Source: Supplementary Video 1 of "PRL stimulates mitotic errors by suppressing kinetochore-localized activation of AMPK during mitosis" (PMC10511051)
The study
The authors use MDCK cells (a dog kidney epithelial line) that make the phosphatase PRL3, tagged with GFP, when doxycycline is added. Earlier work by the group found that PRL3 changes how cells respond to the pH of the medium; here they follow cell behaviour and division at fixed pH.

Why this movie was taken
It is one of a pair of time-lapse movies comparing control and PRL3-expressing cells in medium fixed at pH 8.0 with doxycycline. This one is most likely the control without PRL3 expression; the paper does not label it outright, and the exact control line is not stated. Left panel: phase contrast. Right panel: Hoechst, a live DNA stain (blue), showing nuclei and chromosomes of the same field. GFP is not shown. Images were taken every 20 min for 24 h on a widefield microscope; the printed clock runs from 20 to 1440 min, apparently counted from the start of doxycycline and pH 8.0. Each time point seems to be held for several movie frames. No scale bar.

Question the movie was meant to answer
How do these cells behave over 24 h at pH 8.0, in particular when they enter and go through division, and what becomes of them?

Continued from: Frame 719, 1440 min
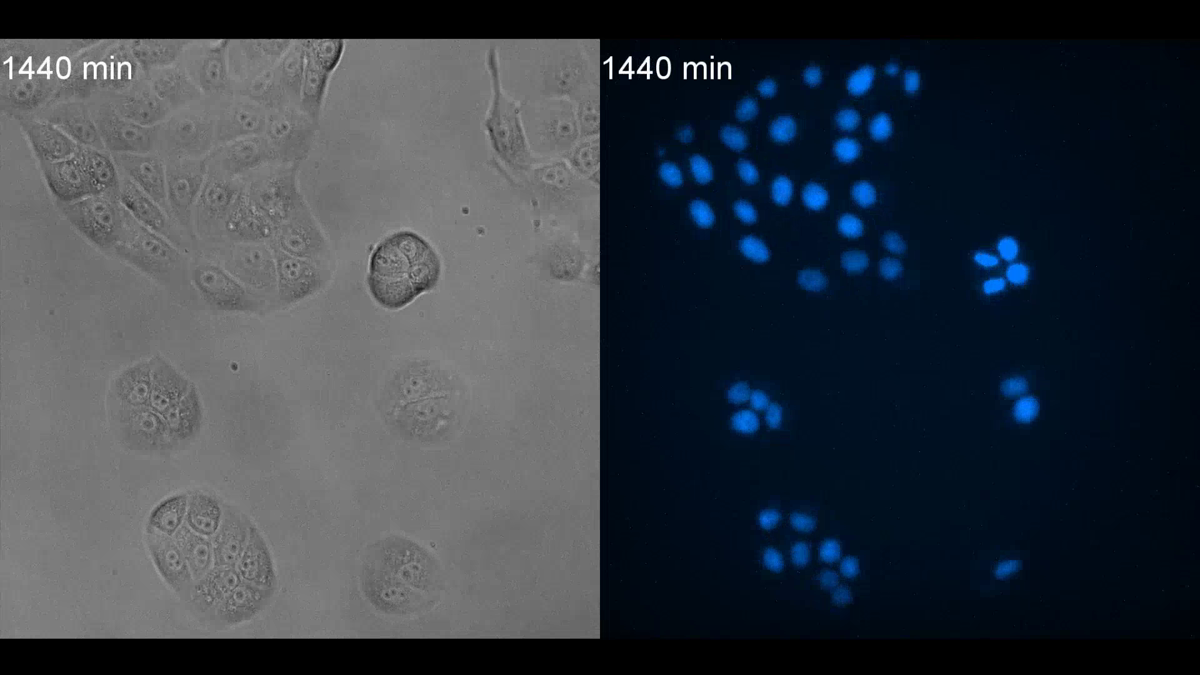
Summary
These MDCK cells grow as an epithelium, keeping contact while they move, round up, divide and flatten again. At 20 min, about 21 Hoechst-stained nuclei lie in one cord-like colony, several pairs and a few single cells. For about four hours they only rearrange. The first metaphase plate appears by 260 min, and its chromosomes have separated by 280 min. Eight divisions are complete by 540 min, fifteen by 860, about twenty by 1100 and about twenty-four by 1340. Typically a cell rounds, aligns its chromosomes and separates them within 20–60 min, a few taking up to about 80; the daughters then usually re-spread in place. Pairs become three-, four- or eight-cell islands, and the cord broadens into a sheet. Late divisions cluster at the colony's upper end (1220–1340 min), and two adjacent cells of a movie-born four-cell island enter mitosis by 1440 min. About 45 stained bodies are then visible. Junctional adhesion and actomyosin tension probably maintain the cohesion, but neither was labelled.

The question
Descriptively, the movie answers clearly: at pH 8.0 most of these cells stay alive and cohesive, enter mitosis and complete it, and produce daughters that flatten and rejoin their neighbours. The frames at 260–280, 500–540, 700–1100 and 1220–1340 min show this; 1440 min shows movie-born cells entering mitosis again, so their cycle was probably completed at this pH. No lasting arrest, general scattering or widespread death appears. Small, fading Hoechst spots at the colony tip are living daughters at the edge of the lit field, since phase contrast shows their nuclei intact. The paired movie supports this one being the control: its cells also divide at first (200–280 min), but later many elongate or round up and several break up with fragmented Hoechst. Whether alkalinity slows the cycle still needs a neutral-pH movie, and a single pair of fields cannot measure PRL3's effect.

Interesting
First, no mitosis is seen before about 240 min, then many follow. The paired movie also shows its first plate only at 200 min, so a shared delay after the medium change or dye addition is possible, but both fields are small and chance remains open. Confidence is low; FUCCI imaging with a mock medium change at pH 7.4 would test it.

Second, related neighbours often divide close together. In the lower island two neighbours separate chromosomes within the same 20 min (880 min). The island beside the colony divides by 280 and 440 min, then two of its cells, apparently one from each sister pair, enter mitosis together at 1440, roughly 17–19 h after birth. Inherited cycle timing is plausible, but near-synchrony between non-sisters also leaves room for contact or mechanical signalling. I am moderately sure of the clustering; lineage tracking and separating sisters would distinguish these.

Third, some daughters are slow to flatten. One lowest daughter stays rounded from 360 to about 600 min, and a small tip daughter from about 600 to 1120 min, yet both finally spread with clear nuclei. Weak adhesion, crowding or lingering cortical tension could explain this; a focal-adhesion marker and a myosin reporter, with a neutral-pH control, would test it.

